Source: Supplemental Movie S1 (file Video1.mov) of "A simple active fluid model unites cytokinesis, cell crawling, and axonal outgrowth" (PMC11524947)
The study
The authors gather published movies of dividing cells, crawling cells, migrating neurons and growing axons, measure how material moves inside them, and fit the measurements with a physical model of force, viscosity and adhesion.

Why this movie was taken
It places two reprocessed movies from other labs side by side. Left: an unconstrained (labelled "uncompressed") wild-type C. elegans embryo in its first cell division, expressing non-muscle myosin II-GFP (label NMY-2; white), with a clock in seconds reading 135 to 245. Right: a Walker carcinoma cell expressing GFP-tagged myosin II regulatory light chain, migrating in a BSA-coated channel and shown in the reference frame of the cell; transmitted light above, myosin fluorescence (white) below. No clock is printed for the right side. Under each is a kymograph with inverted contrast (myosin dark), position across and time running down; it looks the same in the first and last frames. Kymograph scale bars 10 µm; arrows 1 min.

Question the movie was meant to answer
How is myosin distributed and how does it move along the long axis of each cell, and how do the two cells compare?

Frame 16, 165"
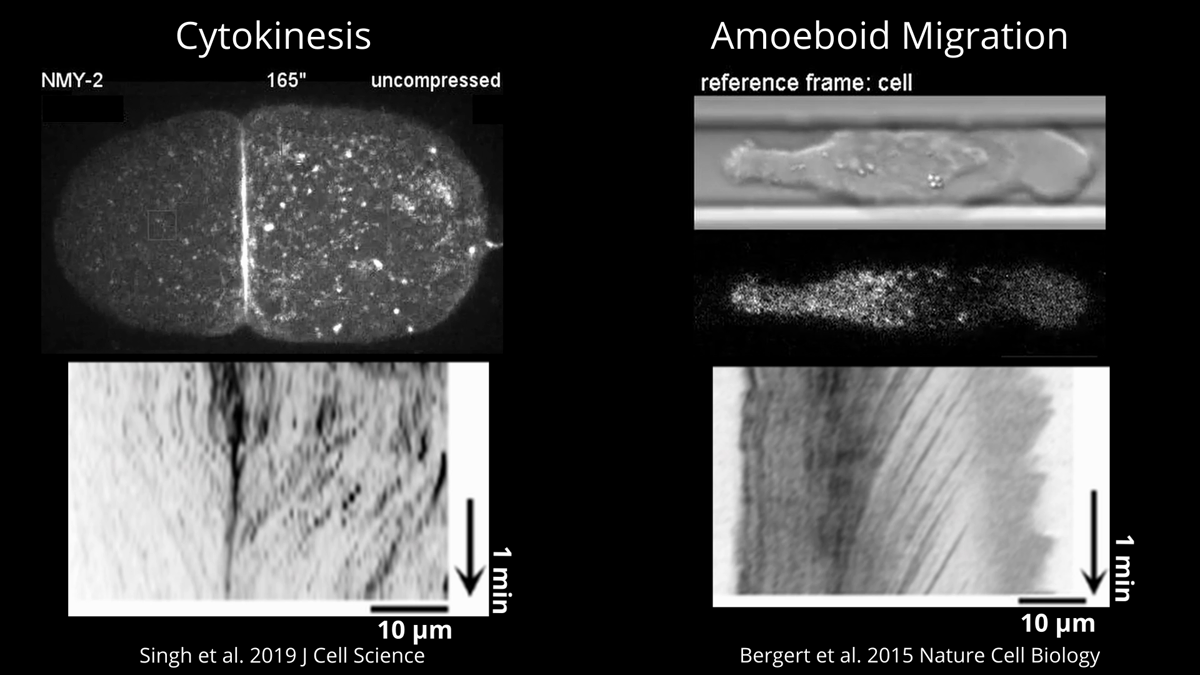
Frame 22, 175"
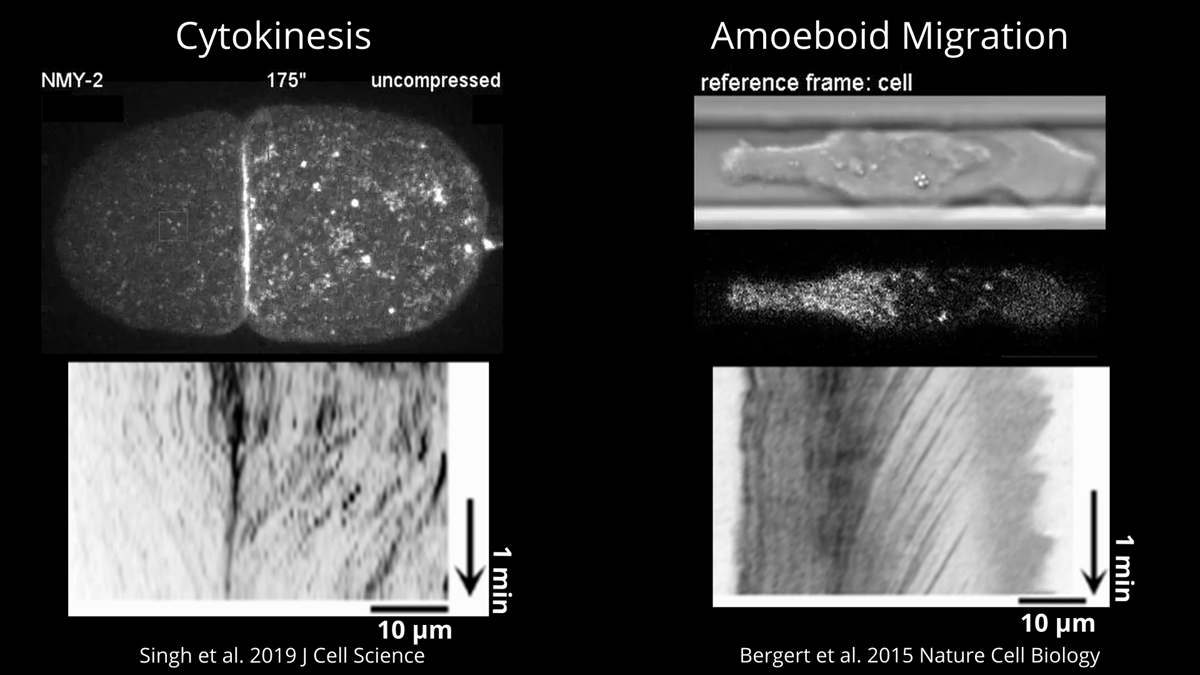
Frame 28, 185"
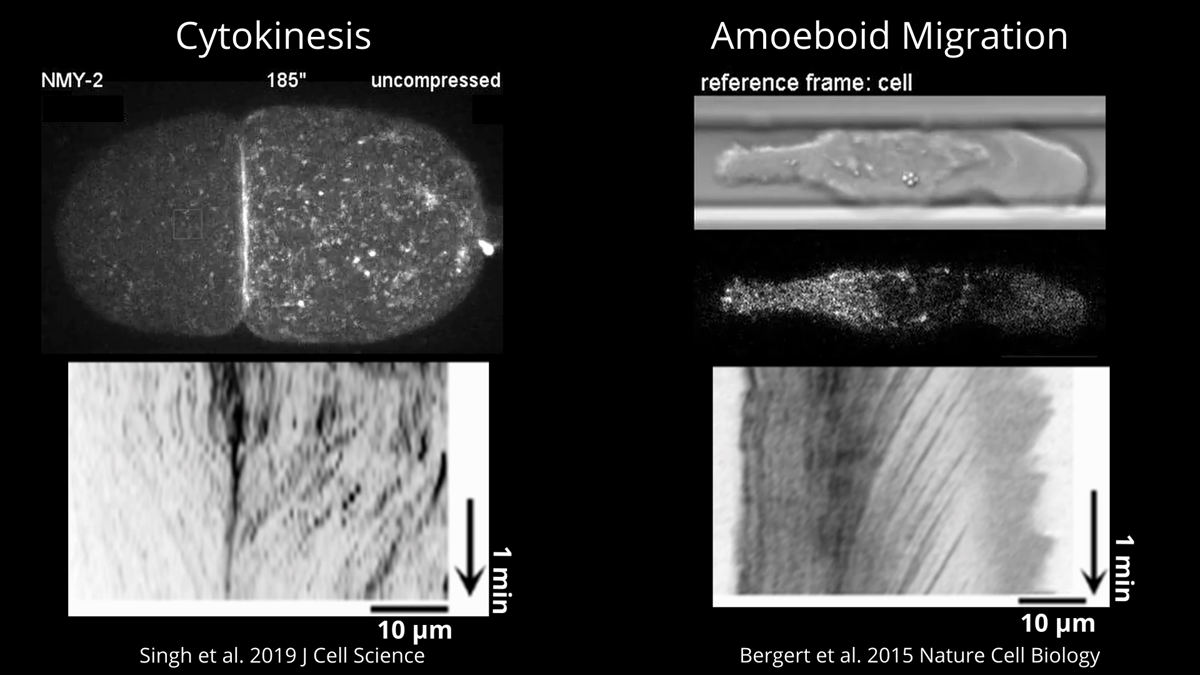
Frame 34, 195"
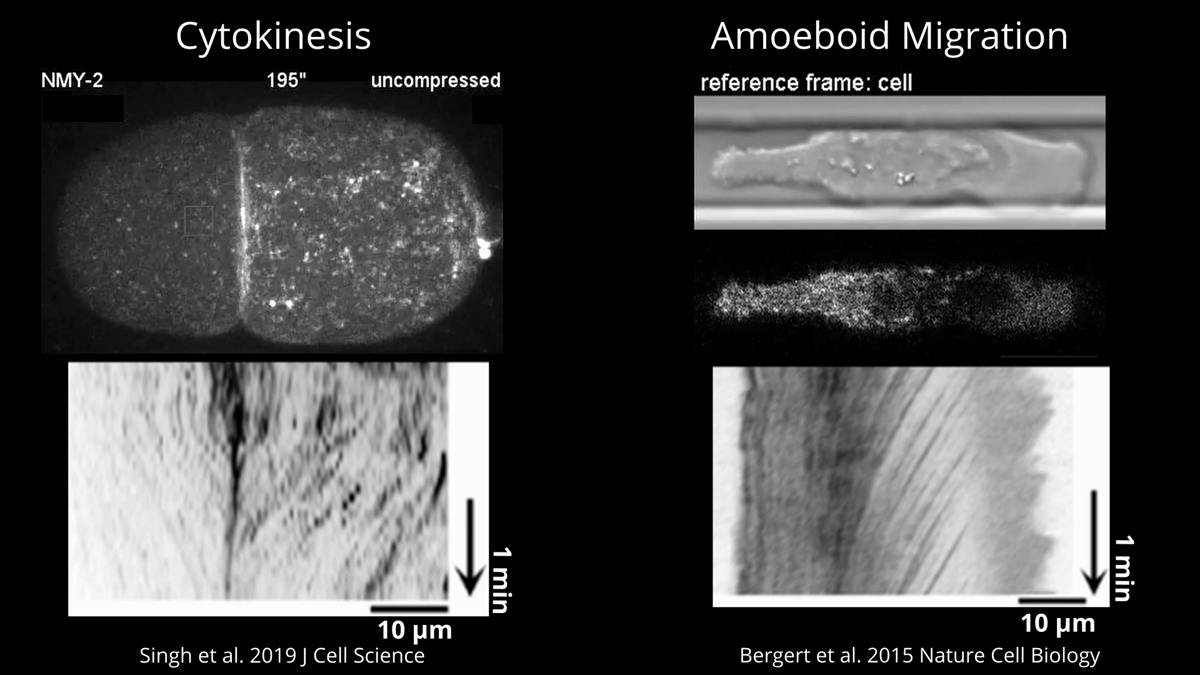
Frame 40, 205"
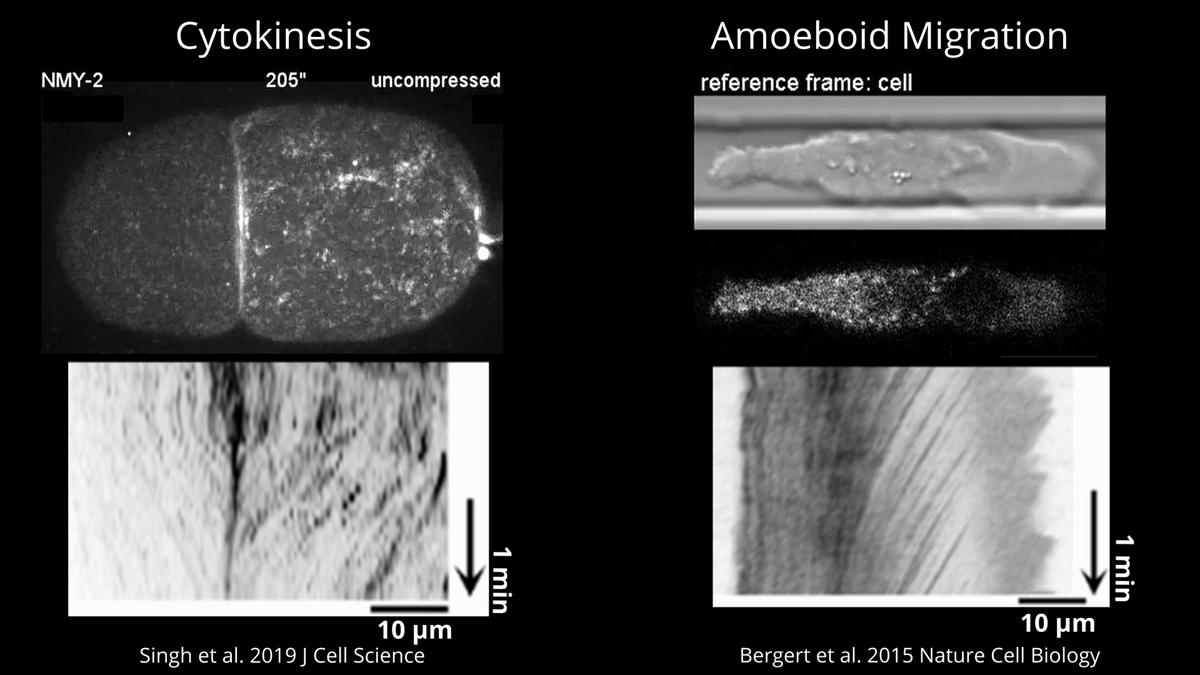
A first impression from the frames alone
Anterior myosin pulses at roughly 30 s intervals at shifting sites while the ring is in place. Clusters gather and scatter around 160 to 185, 195 to 215 and 225 to 245 s, at different places, while equatorward drift continues. About 30 s pulses are known in this embryo, but their persistence beside a ring in cytokinesis suggests (inference) that the RhoA oscillator is not fully silenced outside the equator. The ring dims while these clusters form, so the two may also compete for myosin.

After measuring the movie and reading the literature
Front-half myosin clusters in three bursts during division
In one dividing worm egg, the motor protein myosin gathered into clusters on the front half of the surface in three bursts about 30 to 40 seconds apart while flowing toward the division line, too few bursts in one embryo to show a true clock.

What this movie cannot settle comes first. It shows one embryo, three bursts and two intervals, with no RhoA probe and no view of ring closure. A clock, its cause and a link to the ring are therefore untested or unproven.

What is seen is simpler. As the zygote divides, myosin on the anterior cortex gathers into patches that ride toward the equator and fade. With duplicates removed (23 images, 5 s apart), anterior clustering peaks near 170, 200-205 and 235-240 s. The posterior, measured the same way, does not follow, which argues against whole-field focus or display effects. The drift is 6-7 µm/min.

The reader's details need narrowing. The strongest patch of each burst sits in one upper anterior region, within about 4 µm. That is unlikely by chance if only the strongest patch is counted (p = 0.005-0.013) but not if the top three are (p = 0.10-0.25). Without this region the rhythm disappears. The first two upper patches also overlap in time, so only the gap at 215-225 s is clean.

The interval is suggestive only. Simple noise gives p = 0.01-0.02, but unsynchronised 30 s pulses match it in 4-8% of runs, three of four block-shift tests fail, and power is below one half. Individual places show no second peak.

Patches brighten as they travel although the flow does not converge on average, so simple pile-up is unlikely. Yet local contraction appeared at only 1 of 5 tracked patches, so these may be assembly events rather than contractions.

RhoA control is plausible from other work: a ~30 s RhoA pacemaker during polarising flow in this cell (PMC5354522), and cytokinetic foci lasting 29 ± 2 s with active RhoA outside the equator, from the lab that made this recording (PMC6803361). Activity outside the equator is thus not a surprise.

Competition with the ring is not supported. Zero-lag correlations are mildly negative, but the ring is brighter, not dimmer, 10 s after clustering; it starts to decline before the first burst and rises during the second. The third burst may belong to the new anterior daughter.

The source paper plots the patches as kymograph streaks and treats them as flow under a steady-state model; Figure 1 is a schematic. Other movies contain no embryo. PMC6279378 could not be read. Verdict: familiar cortical pulsing in a known cell, seen during furrowing, with interval and preferred site unproven.

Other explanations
1. TIMING without a clock: independent clusters of ~30 s lifetime (about 65% as the account of timing; compatible with the pulse explanation). For: random runs match in 4-8%, tiles lack a second peak, one region dominates, first two upper patches overlap in time. Against: AR(1) p = 0.01-0.02, one of four block-shift tests p = 0.002.

2. TIMING by a synchronising RhoA oscillator (about 20%). For: three peaks 30-40 s apart. Against: two intervals, one embryo, no rhythm near the ring, no RhoA channel.

3. Passive advection pile-up (about 10%). For: 4 of 5 patches show no active convergence. Against: flow does not converge on average, and patches brighten while moving.

4. Focus, bleaching, display, duplicates (about 5%). Against: posterior does not follow, duplicates removed, polar body masked. A local depth change cannot be excluded in a projection.

5. Competition with the ring (about 5%). Detrended ring-clustering correlation at zero lag -0.41, -0.40, -0.22 for three detrendings, which mildly favours competition; but +0.30, +0.31, +0.67 when the ring is read 10 s after clustering, where dips were predicted. Ring decline starts before burst one; its bright length shrinks 211 to 92 rows, as expected for ingression (inference).

6. Burst three belongs to the newly formed anterior daughter (about 35% for that burst). Ring contrast is then 19-15 and the line bows; closure is not visible.

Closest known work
Nearest opened: PMC5354522 (Nishikawa 2017): ~30 s oscillation of NMY-2 intensity change and flow, RhoA pacemaker, same cell. Differs: polarising flow. The second autocorrelation peak was undetectable in 12 of 25 normal embryos, so one embryo decides little.

PMC6803361 (Singh 2019, origin of this recording; opened by passages): NMY-2 foci in cytokinesis, lifetime 29 ± 2 s, flow 6 µm/min, active RhoA outside the equatorial zone (compressed embryos). Differs: no recurrence interval found.

PMC6279378 (Michaux 2018, excitable RhoA pulses): NOT readable; seen only as cited in PMC9206115 (opened), as pulsed contractions at polarity establishment. PMC9206115 itself: Rho excitability at cytokinesis in frog and starfish; different organisms.

PMC6063732 (opened): myosin puncta as flow markers in cytokinesis. PMC9799973, PMC7401816 (opened): anterior-posterior ECT-2 and myosin differences. No periodicity found in the passages read.

Left as new: three anterior burst times and a possible preferred region during furrowing, in one embryo.

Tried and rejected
Single-tile periodicity: no second peak. Posterior and near-ring rhythm: none. Ring competition: sign changes with lag and strength with detrending. Local contraction: 1 of 5 patches. Preferred site: significant for the single strongest patch, lost when three are counted, and region chosen after seeing the data. Tracks: the first merges with the second upper patch; the lower L2 track is unreliable. Duplicates and global intensity artefacts rejected. Simulation power 29-42%, so negative timing tests do not exclude a clock.

